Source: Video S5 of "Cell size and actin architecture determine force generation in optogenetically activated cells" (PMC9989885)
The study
The authors use blue light to activate RhoA in NIH 3T3 mouse fibroblasts (CIBN-GFP-CAAX plus CRY2-based optoGEF-RhoA) and measure the forces on soft polyacrylamide gels by traction force microscopy, comparing fibronectin pattern sizes and shapes.

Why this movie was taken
It shows a cell on the hazard pattern (three T-shaped branches from a centre), for comparison with discs, during a sequence of whole-cell photoactivation (PA) pulses. The study used 460 nm pulses of 10 to 200 ms; pulse times are not marked in the frames shown. Single panel: grey transmitted-light image with red arrows, presumably traction force vectors computed from gel bead displacements. The red, green and magenta lines through the centre are not explained. Clock h:min:s, 0 to 01:31:30, about 15 s per frame. Printed scale bar 10 µm; it makes the cell smaller than the stated pattern size, so scale is uncertain.

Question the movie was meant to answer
Do the forces this cell exerts on its substrate change over the light-pulse sequence, and if so when, where and by how much?

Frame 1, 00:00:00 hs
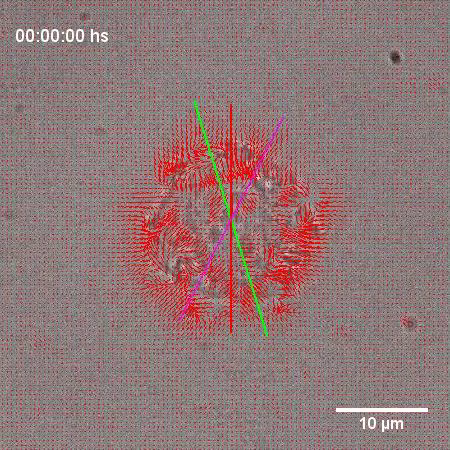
This fibroblast is already pulling on its gel at the start, presumably by steady myosin II contraction of actin bundles anchored through integrin adhesions to fibronectin. The longest traction vectors form a broken ring at its margin, along the upper edge, both flanks and several patches below, while those beneath the cell centre are short. That is how an adherent contractile cell is expected to load its substrate: tension largely balances inside the cell and is passed to the gel at peripheral adhesions. Vectors on the flanks lie roughly radially, consistent with inward pull, though arrowheads are too small to confirm the sign. The arrows alone do not separate the ring into branches, but the paper's stress map of this same cell does: the load falls into three blocks, top, lower left and lower right, with gaps between them, as expected if adhesions gather on the pattern's three arms. Short vectors far from the cell give the noise level, and those just outside its edge may partly reflect limited traction resolution.

The experiment adds a switch to this machinery. Blue light makes CRY2 bind membrane-anchored CIBN, bringing the RhoA activator to the cortex; RhoA then drives ROCK, myosin activity and formin-based actin assembly. If the actin can transmit the added tension, marginal tractions should rise after each pulse and relax as CRY2 reverts over minutes. This frame serves as the reference.

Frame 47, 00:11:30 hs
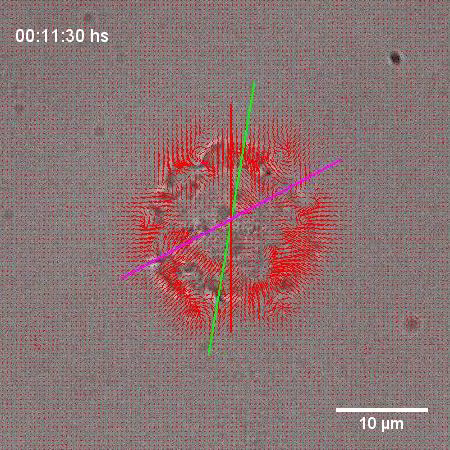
The fibroblast receives its first light pulse late in this interval, with LIGHT ON shown from 00:10:00 to 00:11:00, and its pull appears to rise slightly. If the lengths of the two tilting lines report contractile moment, both are about 8 to 10% longer at 11:30 than over the two minutes before the pulse. In the first ten minutes one line could lengthen as the other shortened, but their mean stayed nearly level. A gain along both axes is what RhoA acting through ROCK on myosin II across the whole cell would produce. In other cells this activator reaches the membrane within 10 s and traction nears a plateau within about a minute of repeated pulses [PMC5309899], so the timing fits, although the rise is small and drift could contribute.

Throughout, the cell keeps its load on peripheral adhesions and mainly changes how it is shared: the patch beneath the upper edge comes and goes, whereas by 11:30 vectors pack more densely along the lower-right flank and in a band at the lower-left edge. Vector lengths show where load sits rather than its total, because the arrows seem to be rescaled frame by frame. Dark and bright folds at the margin appear and vanish within minutes, probably ruffles or small protrusions, so local actin turnover may be shifting tension between neighbouring adhesions. The two lines swing back and forth, as expected of force axes when the pull is nearly even.

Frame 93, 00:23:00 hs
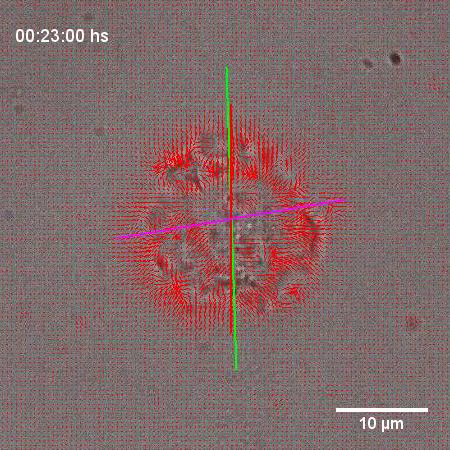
The fibroblast relaxes after its first pulse and then answers the second one clearly. From 11:30 both tilting lines shorten, and by about 17:00 their mean is some 15% lower, as expected when CRY2 reverts and RhoA and myosin activity decay. Traction patches meanwhile wander between adhesions and marginal folds come and go.

LIGHT ON returns from 20:15 to 21:15. If line length reports contractile moment, both lines have grown by 20:30, about 9% for the longer and 19% for the shorter. The longer one then goes on lengthening, to about a quarter above its starting value at 23:00 and near vertical, while the shorter falls back to about 10% above. The cell therefore first pulls harder in all directions and then mainly along one axis, consistent with RhoA-ROCK-myosin activation transmitted by an uneven set of actin bundles. In the paper's movie of a cell on a disc the same lines lengthen at each label, which supports reading them as contractile moments.

The first step comes within a single 15-second frame interval. The activator binds the membrane within 10 s in other cells [PMC5309899], but this is still fast for myosin, and the cell's folds also change more than usual over that step, so a short unshown pause around the pulse is possible.

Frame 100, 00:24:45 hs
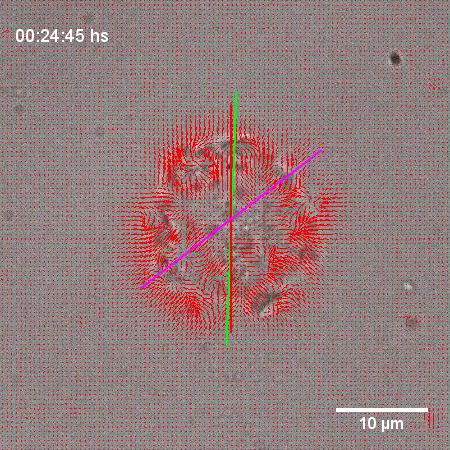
The fibroblast's pull along its vertical axis is easing, as expected if the RhoA boost from the pulse labelled at 20:15 to 21:15 is fading. If the longer tilting line reports contractile moment, it has lost roughly a sixth of its length since 23:00. Most of that drop came between 23:30 and 24:00, followed by a slower decline, while the long vectors beneath the lower edge thinned out. A rise and partial fall within about five minutes fits CRY2 reversion, which takes around 5 minutes in other cells [PMC5309899], with RhoA and myosin activity decaying behind it.

The cell is redistributing load as well as dropping it: the shorter line keeps its length but swings about 30°, and traction concentrates in right-flank and upper-left patches. New folds arch along the upper edge and appear at the lower right, probably ruffles from local actin turnover. The two lines are clearly not perpendicular, so they cannot be the principal axes of one symmetric force moment; reading them as force axes needs that caution.

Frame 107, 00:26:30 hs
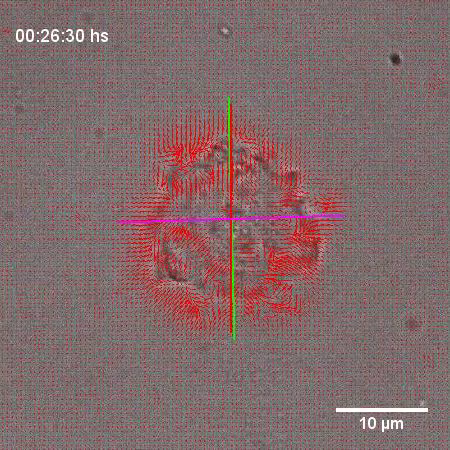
The fibroblast goes on relaxing slowly along its vertical axis while changing where it grips and pulls. The longer line loses only about 5%, bringing it close to the shorter one, so if line length reports contractile moment, the cell now pulls almost equally in all directions. This is compatible with a fading RhoA response to the pulse that began at 20:15, but so small a loss could equally be drift.

The redistribution is quicker. Between 25:30 and 26:00 the compact upper-left patch loosens and the shorter line turns by about 30°. A curved fold appears at the lower-left margin, then closes into a loop, and others line the upper-right edge while the lower-right fold fades. These are probably actin ruffles, and adhesions nearby may be passing load to neighbours.

From 26:00 the lines are perpendicular, so my earlier objection to force axes was too strong: their skew could reflect noise or an unbalanced torque in a nearly isotropic pull.

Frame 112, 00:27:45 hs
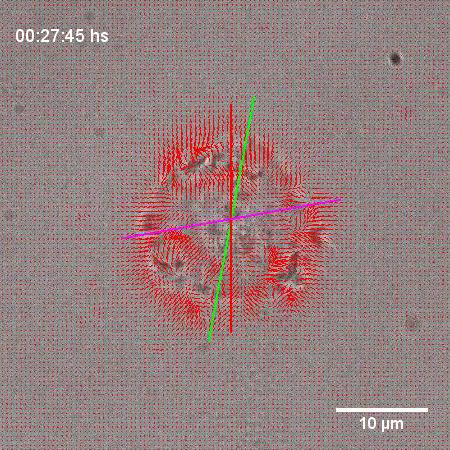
The fibroblast seems to have stopped relaxing and now holds a steady total pull, about 7 minutes after the pulse labelled at 20:15 to 21:15. If line length reports contractile moment, the longer line stays within about 4% and ends slightly longer, so the RhoA response is probably largely spent. Both lines swing to and fro by up to about 30° between neighbouring time points with no lasting turn, as expected when a nearly even pull leaves its main axis poorly defined.

Local remodelling continues. Folds fade along the upper-right edge, while from about 27:15 thicker ones build at the upper left and lower right, and short traction vectors crowd around both. Ruffling actin and nearby adhesions may be redistributing tension there, although the folds alone do not show adhesion turnover. The lower-left loop breaks into separate remnants.

The lines are about 20° off perpendicular again at 27:45, so the perpendicularity I noted from 26:00 did not last; their reading as force axes stays provisional.

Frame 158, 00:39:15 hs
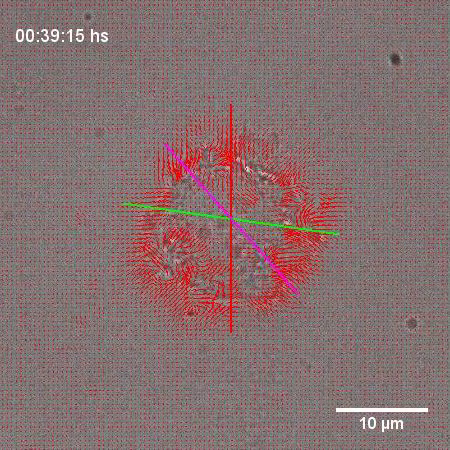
The fibroblast receives its third light pulse, marked LIGHT ON from 30:30 to 31:30, and pulls harder at once. If line length reports contractile moment, both lines grow by about 10% between 30:30 and 30:45, and by 31:30 the longer is about 13% and the shorter about 16% above 30:30. The stress map of this same cell agrees: local peaks rise and the loaded area nearly doubles by 31:30, staying high until about 34:30. Gain along both axes that begins with the light fits whole-cell RhoA-ROCK-myosin activation. The lines return near their starting values by 33:30, as CRY2 reversion predicts, then fall below them by 35:30 and stay low.

Over the first step of the response the marginal folds at upper left and lower right give way to finer ones, perhaps because RhoA suppresses ruffling, although the granules also sharpen, so the focus may have shifted. Marginal vectors look shorter during the response, but the arrows appear to be rescaled to the local peaks, so this need not mean weaker grip.

Later the longer line turns from near vertical to near horizontal by 37:15 and ends there, with the right flank loaded, so adhesions there probably carry more of the tension. The lines are only about 40° apart at 31:30 and 35:30, so they are not simple principal axes.

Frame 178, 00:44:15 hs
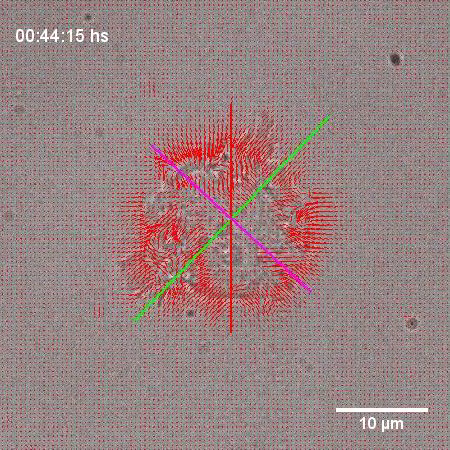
The fibroblast now pulls harder along one diagonal, upper right to lower left, without a light pulse. If line length reports contractile moment, the longer line grows by about a third from 39:15 to 43:15, then levels off slightly lower. The shorter one first dips, then ends only about 5% up, so the pull becomes more directional. No LIGHT ON label appears in this interval and the last one ended at 31:30, so this is probably spontaneous contraction or adhesion remodelling. Its form also differs from the response at 30:30: it builds over minutes and mainly along one axis, and the stress map of the same cell shows no lasting gain in loaded area.

The grip reorganises alongside. Traction gathers into a dense band above an arching fold at the upper edge, while the right flank stays loaded and the bright upper-right fold disperses, probably as ruffling actin and adhesions remodel.

The near-horizontal axis was temporary: it turns about 55°. The lines are nearly perpendicular from 41:00, making force axes more plausible again.

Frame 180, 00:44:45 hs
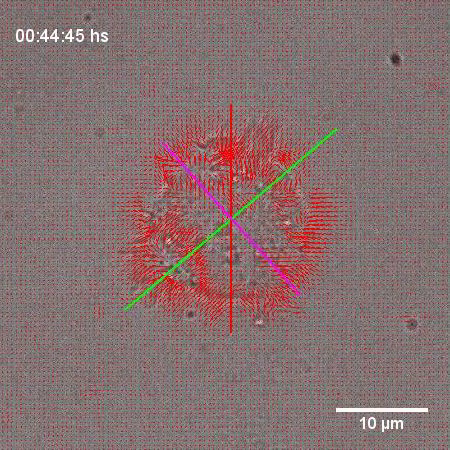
The fibroblast keeps its overall pull and its upper-right to lower-left bias over these 30 seconds while the traction peaks shift along its margin. If line length reports contractile moment, the longer line stays within about 4% and the shorter ends about 6% down. The lines remain nearly perpendicular and turn by only about 5°. These changes are no larger than earlier flicker, so the plateau holds and nothing points to a new RhoA response; no LIGHT ON label appears.

The inner patch on the right flank weakens by 44:30, though the long vectors outside it remain. The dense upper band then breaks up by 44:45, leaving a compact patch near the top midline and a small one at the upper right, as the fold beneath it changes shape. Fifteen seconds is short for adhesions to assemble or dissolve, so existing adhesions are probably exchanging load as ruffling actin moves, although traction-reconstruction noise could contribute.

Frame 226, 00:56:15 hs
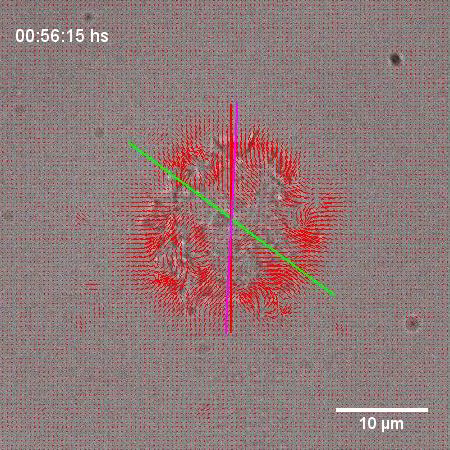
The fibroblast receives its fourth light pulse, marked LIGHT ON from 45:45 to 46:45, and answers with its strongest pull so far, followed by relaxation. If line length reports contractile moment, the longer line jumps about 17% between 45:45 and 46:00 and peaks at 46:15, when the shorter is only a few percent up. Both had already been growing for about 45 seconds, so spontaneous contraction contributes, but the step itself coincides with the light. In the stress map of this cell the loaded area about doubles, with the highest stress on the lower right flank, where the arrows are also densest. The longer line then falls by nearly a fifth by 49:15, as decaying RhoA and myosin activity would predict.

A second, slower change follows without light: between 49:30 and 52:00 the shorter line lengthens by about a fifth, so the pull becomes more even, and by 54:15 the two match. By 50:30 the upper-left, lower-right and lower-left margins are all loaded. A traction band beside the long lower-left fold sharpens by 52:30, then breaks up as the fold does, probably through actin remodelling.

The lines nearly coincide at 54:15, ruling out simple perpendicular axes, but a nearly even pull with slight torque could produce this.

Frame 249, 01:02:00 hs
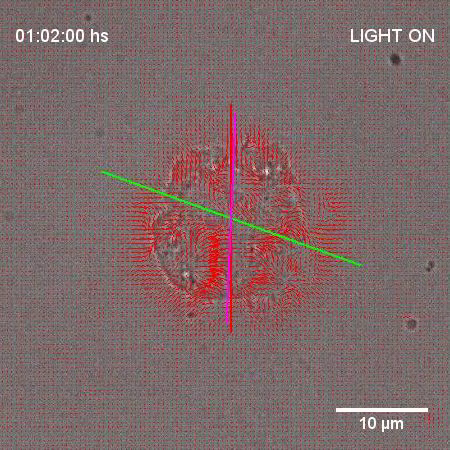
The fibroblast becomes steadily more directional, pulling harder from side to side before its fifth pulse, which is marked LIGHT ON from 01:01:00 to 01:02:00. If line length reports contractile moment, the longer line grows about 13% from 56:15 to 01:01:00 and turns some 40° to near horizontal, while the shorter ends about 8% down. This precedes the light, so it is probably spontaneous contraction or load transfer between adhesions. The lines approach perpendicular as the pull becomes uneven, which favours force axes.

The pulse changes where the cell pulls more than how much. By 01:02:00 neither line has gained, and the longer one has swung back about 20°. Yet in the stress map of this cell the loaded area nearly doubles within 15 seconds of the label's start and local peaks rise. Traction concentrates in a narrow band in the lower half, just beside the midline, already forming at 01:01:00. RhoA may therefore raise tension at opposing sites whose pulls add little to the whole-cell moment. Marginal vectors look shorter, probably because arrows are rescaled to this peak. A smooth arc now borders the lower-left margin where folds were jumbled, probably reflecting local actin reorganisation.

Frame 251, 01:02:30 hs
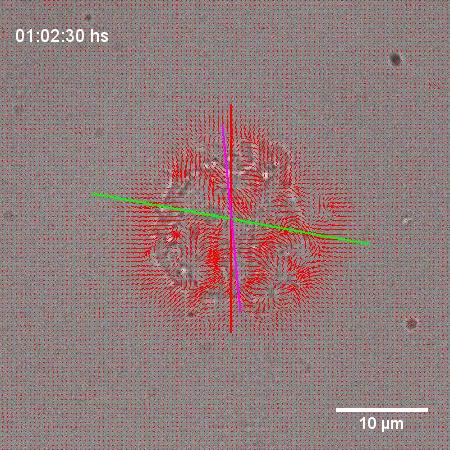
The fibroblast shows no added overall pull 90 seconds after the fifth pulse began at 01:01:00, although load spreads back toward its flanks. If line length reports contractile moment, the longer line gains only about 2% and swings about 10° nearer horizontal, while the shorter holds at 01:02:15, then falls about 12%. The pull is therefore more side-to-side, because vertical tension drops. Higher RhoA activity throughout the cell might be expected to raise both, yet what stays raised is local: in the stress map of this cell the loaded area remains nearly twice its level before the pulse.

By 01:02:15 the dense inner traction band contracts to a compact patch, while vectors lengthen on the left flank and lower right. Tension probably passes between existing adhesions, although the change in illumination and arrow scaling may contribute to so fast a step. The smooth lower-left arc breaks up and a fold appears near the top, probably reflecting continued actin ruffling.

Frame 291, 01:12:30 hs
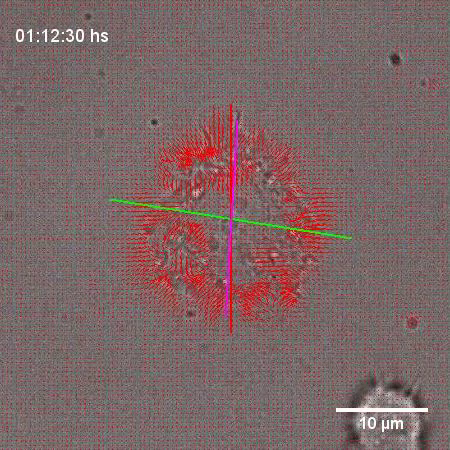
The fibroblast keeps its locally raised traction for about three more minutes after the fifth pulse, then relaxes. In the stress map of this cell the loaded area peaks near 01:03:45 and is back at its level before the pulse by about 01:06:45, a time course that fits RhoA and myosin activity decaying as CRY2 reverts. The whole-cell pull follows only weakly. If line length reports contractile moment, at 01:04:15 the longer line is 9% and the shorter about 11% above 01:02:30, but the longer one's peak lasts a single frame and the shorter only regains its length before the brief dip, so this adds little to the side-to-side pull already present before the light.

The decline is clearer. The longer line falls about 16% by 01:05:45 and reaches its lowest values between about 01:07:00 and 01:09:00. It ends 14% below 01:02:30, while the shorter ends 6% above, making the pull more even.

Load also moves. At 01:07:30 the left flank is sparse and traction gathers at the right and lower right; the left later regains vectors. From 01:10:45 a dense band builds above a thick upper-left fold, probably where ruffling actin and adhesions remodel. Floating rounded bodies, possibly detached cells, pass nearby late on and could disturb bead tracking.

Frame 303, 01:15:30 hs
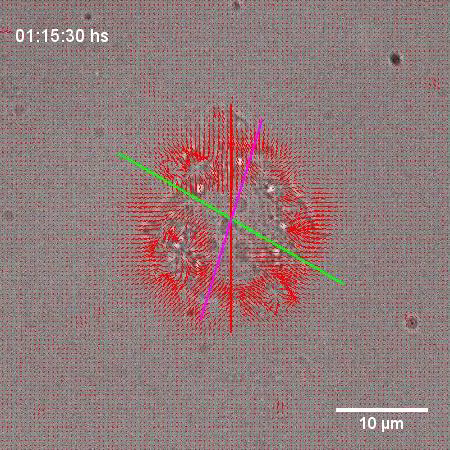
The fibroblast rebuilds its pull along a new diagonal, upper left to lower right, after a short dip. If line length reports contractile moment, the longer line falls about 8% by 01:13:00, recovers between 01:14:00 and 01:14:30, and ends 7% above its 01:12:30 value. The shorter ends about 6% up, while the longer turns some 20°, mostly in that same half-minute. No LIGHT ON label appears, and more than 13 minutes have passed since the one at 01:01:00, so spontaneous contraction or load transfer between adhesions is likelier than a RhoA response.

A chain of rounded bodies, probably detached cells, drifts across the lower-left margin from 01:13:30 and is gone by 01:15:00. Vectors over it at 01:14:00 and 01:14:30 are probably tracking errors, but the new axis outlasts it, so it cannot be solely responsible. Meanwhile the dense upper-left band loosens and traction gathers in an arc at the left margin and a compact right-flank patch, suggesting redistributed load. Brighter intracellular granules may reflect a focus shift.

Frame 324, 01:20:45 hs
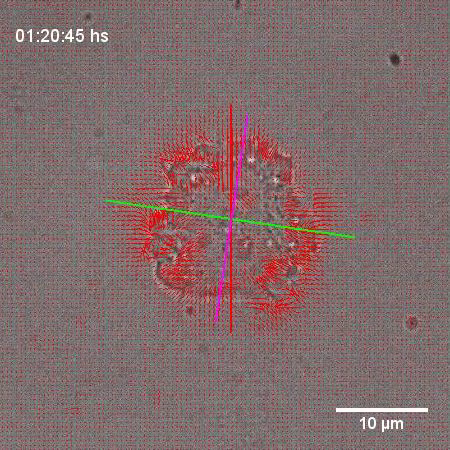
The fibroblast answers its sixth pulse, marked LIGHT ON from 01:16:15 to 01:17:15, with the most even rise in pull of the sequence so far: both axes strengthen together, then relax. If line length reports contractile moment, both lines jump about 15% between 01:16:15 and 01:16:30, and at 01:17:15 they are about 18 to 20% above 01:15:30. Both return near their 01:15:30 lengths by 01:20:00. In the stress map of this cell the loaded area nearly doubles over the same first step. A nearly proportional rise beginning with the light is what whole-cell RhoA-ROCK-myosin activation predicts, and the fall within about four minutes fits RhoA activity decaying as CRY2 reverts. The folds also change more than usual over that first step, so a short unshown pause or refocus around the pulse is possible.

A smooth, rounded lobe swells from the upper-right margin by 01:17:15, and a continuous arc borders the upper edge through 01:20:00. It could be a pressure-driven bleb under raised cortical tension, or a broad ruffle; in the paper's disc movie, round blebs appear around the cell when the light comes on, which favours a bleb. From 01:20:00 the longer line swings about 30° toward horizontal, probably as load passes between adhesions.

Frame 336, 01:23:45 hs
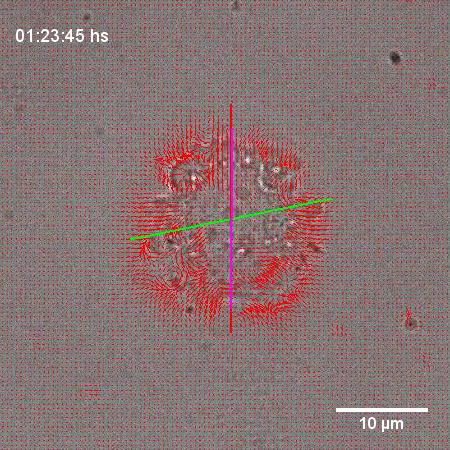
The fibroblast is losing tension along both axes together, by about 7 minutes after the pulse labelled from 01:16:15. If line length reports contractile moment, the longer line falls about 18% and the shorter about 14% over these three minutes, fairly steadily after the first half-minute. Decaying RhoA-ROCK-myosin activity would lower whole-cell tension in this proportional way. Both lines had already returned near their pre-light lengths by 01:20:00, so the cell now drops below that level, as it did after the pulses at 30:30 and 01:01:00. Delayed negative feedback, loosened adhesions or spontaneous drift could explain an undershoot. So could actin that fluidizes under the added stress, proposed for single cells lit on one half, whose traction keeps falling after the light stops [PMC10511242].

Local grip keeps shifting during the decline. The lower-left marginal fold loses definition by 01:21:15 as traction spreads around it, and a compact right-flank patch forms by 01:22:45 and disperses by 01:23:45, probably as adhesions exchange load. The longer line's tilt swings both ways, so no lasting reorientation is established.

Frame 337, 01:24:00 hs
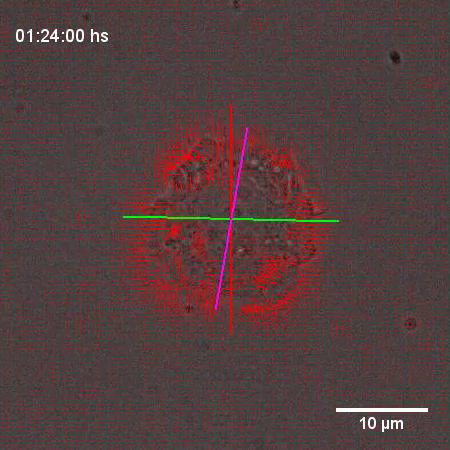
The fibroblast shows no clear change in overall pull over these 15 seconds, so its decline in tension may be pausing but has not reversed. If line length reports contractile moment, the longer line gains about 5% and the shorter almost nothing, which is within earlier flicker. Both lines tilt by 10 to 12° the same way, keeping their angle to each other near 80°. The side-to-side pull therefore remains slightly dominant.

The main load-bearing sites also persist: traction stays dense along the upper-left margin, in the inner lower-right patch and in the lower-right marginal band, suggesting that the same adhesions hold the cell. A small patch at the left flank gives way to one further inward, perhaps through local load transfer or tracking noise.

The transmitted light dims abruptly across the whole field, so the duller granules and folds need not mean actin remodelling. No LIGHT ON label appears, and dimming alone is not evidence of RhoA activation.

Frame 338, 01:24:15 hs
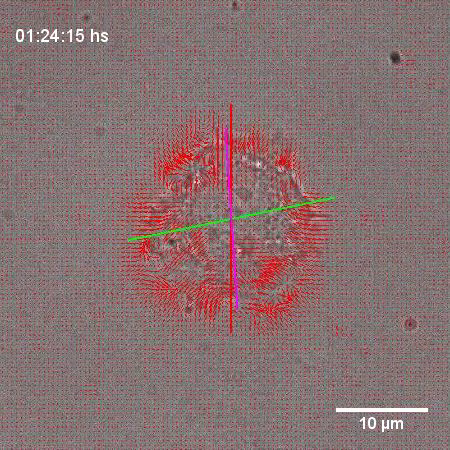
The fibroblast holds its pull steady over these 15 seconds, so the pause in its tension decline continues. If line length reports contractile moment, the longer line is about 3% down and the shorter about 1%, both within flicker. Both lines tilt about 13° in the same sense and stay near 82° apart, so a mild side-to-side bias remains without a well-fixed axis.

Load stays on the upper-left band and the inner lower-right patch, probably borne by the same adhesions, while the lower-right marginal band looks looser. The inward patch I noted on the left has gone and a small one lies at the left flank again, which makes tracking noise likelier than lasting load transfer.

The transmitted light is back, and granules and the upper-right edge are distinct again, so their dulling was optical. No LIGHT ON label appears and tension has not risen, so nothing suggests that the dim frame marked RhoA activation, though 15 seconds is short for a response.

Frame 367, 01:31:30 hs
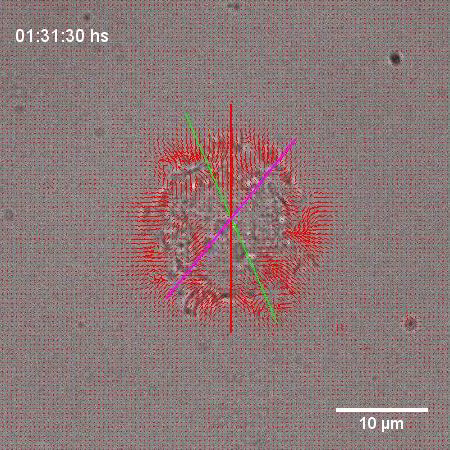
The fibroblast reverses its tension decline and rebuilds its pull without light: no LIGHT ON label appears after 01:17:15. If line length reports contractile moment, the longer line falls about 14% by 01:25:30, so the pause did not last. After bottoming out near 01:25:45 it grows by more than a third by 01:29:00, turning from near horizontal to vertical, while the shorter gains about 20%. It then slips back, and the movie ends with the lines 7% and about 10% above 01:24:15. Beginning at least 8 minutes after the last pulse, this is probably spontaneous actomyosin contraction or load transfer.

It also differs in form from the responses to light. It builds over about three minutes instead of stepping up within one frame, and the stress map of this cell shows no gain in loaded area, whereas that area about doubled after each of the last four pulses. So the rise shows that this cell's own fluctuations can match a light response in size, but not that the light responses were fluctuations.

Thin folds reach beyond the upper edge by 01:29:00 as traction packs into the upper-left band, probably as ruffling actin loads nearby adhesions. That band then loosens, while a compact right-flank patch persists. The lines are about 37° apart at 01:30:15, so they are not simple perpendicular force axes.

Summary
This fibroblast pulls on its gel throughout, presumably through myosin II tension in actin bundles held by integrin adhesions. Traction forms a patchy marginal ring, weak beneath the cell centre; the paper's stress map of the same cell resolves it into three blocks, as expected for a three-armed pattern. Blue light should recruit the RhoA activator to the membrane and raise this tension through ROCK and formins.

LIGHT ON is shown for one minute from 10:00, 20:15, 30:30, 45:45, 01:01:00 and 01:16:15. If line length reports contractile moment, pull steps up at the second, third, fourth and sixth pulses, rises slightly after the first and barely at the fifth, and eases over about three to six minutes. Local stress rises and its loaded area about doubles after each of the last four pulses, including the fifth. The pull falls below its earlier level after the third, fifth and sixth pulses, and the cell ends with both lines about 10% shorter than at the start, so tension did not accumulate. Slower rises also come without light. Meanwhile load moves among marginal sites as folds, probably ruffles, come and go.

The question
Yes, forces change with the light, modestly and briefly. Mean line length in the minute after light onset peaks about 5, 12, 16, 16, 6 and 21% above the two minutes before, for pulses one to six. Shifting the six pulse times along the movie never gives an average rise as large as the true times. Single-frame rises of 10 to 16% occur at four pulses, against no more than about 7% away from light. That ties the rises to the pulses; that RhoA causes them is inferred from the design, since no RhoA signal or unlit control is shown. The steps are faster than expected for myosin, and the cell image also shifts slightly at the pulses, so a short unshown pause or refocus is possible. A cell on a disc in the paper's companion movie responds more strongly, its longer line growing by about 50 to 90% at each of the last four pulses. Where traction peaks differs between pulses: the lower right flank at the fourth, beside the lower midline at the fifth. Absolute force cannot be read: arrows have no printed scale and seem to be rescaled each frame, and the lines are unexplained and often not perpendicular.

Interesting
1. The cell also strengthens its pull without light (39:15 to 43:15, 01:25:45 to 01:29:00). These rises take minutes, favour one axis and do not enlarge the loaded area, unlike the light responses. Spontaneous contraction or adhesion remodelling could do this; the rises are fairly certain if line length means tension, the cause is not. Test: image a RhoA sensor spectrally separate from the optogenetic light alongside traction, in unlit cells and with ROCK inhibition.

2. Tension undershoots after three of six pulses (30:30, 01:01:00, 01:16:15), suggesting negative feedback on RhoA, slipping adhesions or actin that fluidizes under stress, as proposed for half-lit single cells [PMC10511242]. Confidence is low, since drift of this size also occurs. Test: average many pulses and sham pulses, and track myosin and paxillin.

3. The fifth pulse raises local stress without a clear gain in whole-cell pull, so light may load opposing sites whose pulls add little to the overall moment. Confidence is moderate for the difference and low for the cause. Test: compute strain energy and moment together, with LifeAct and paxillin imaged, over repeated pulses.

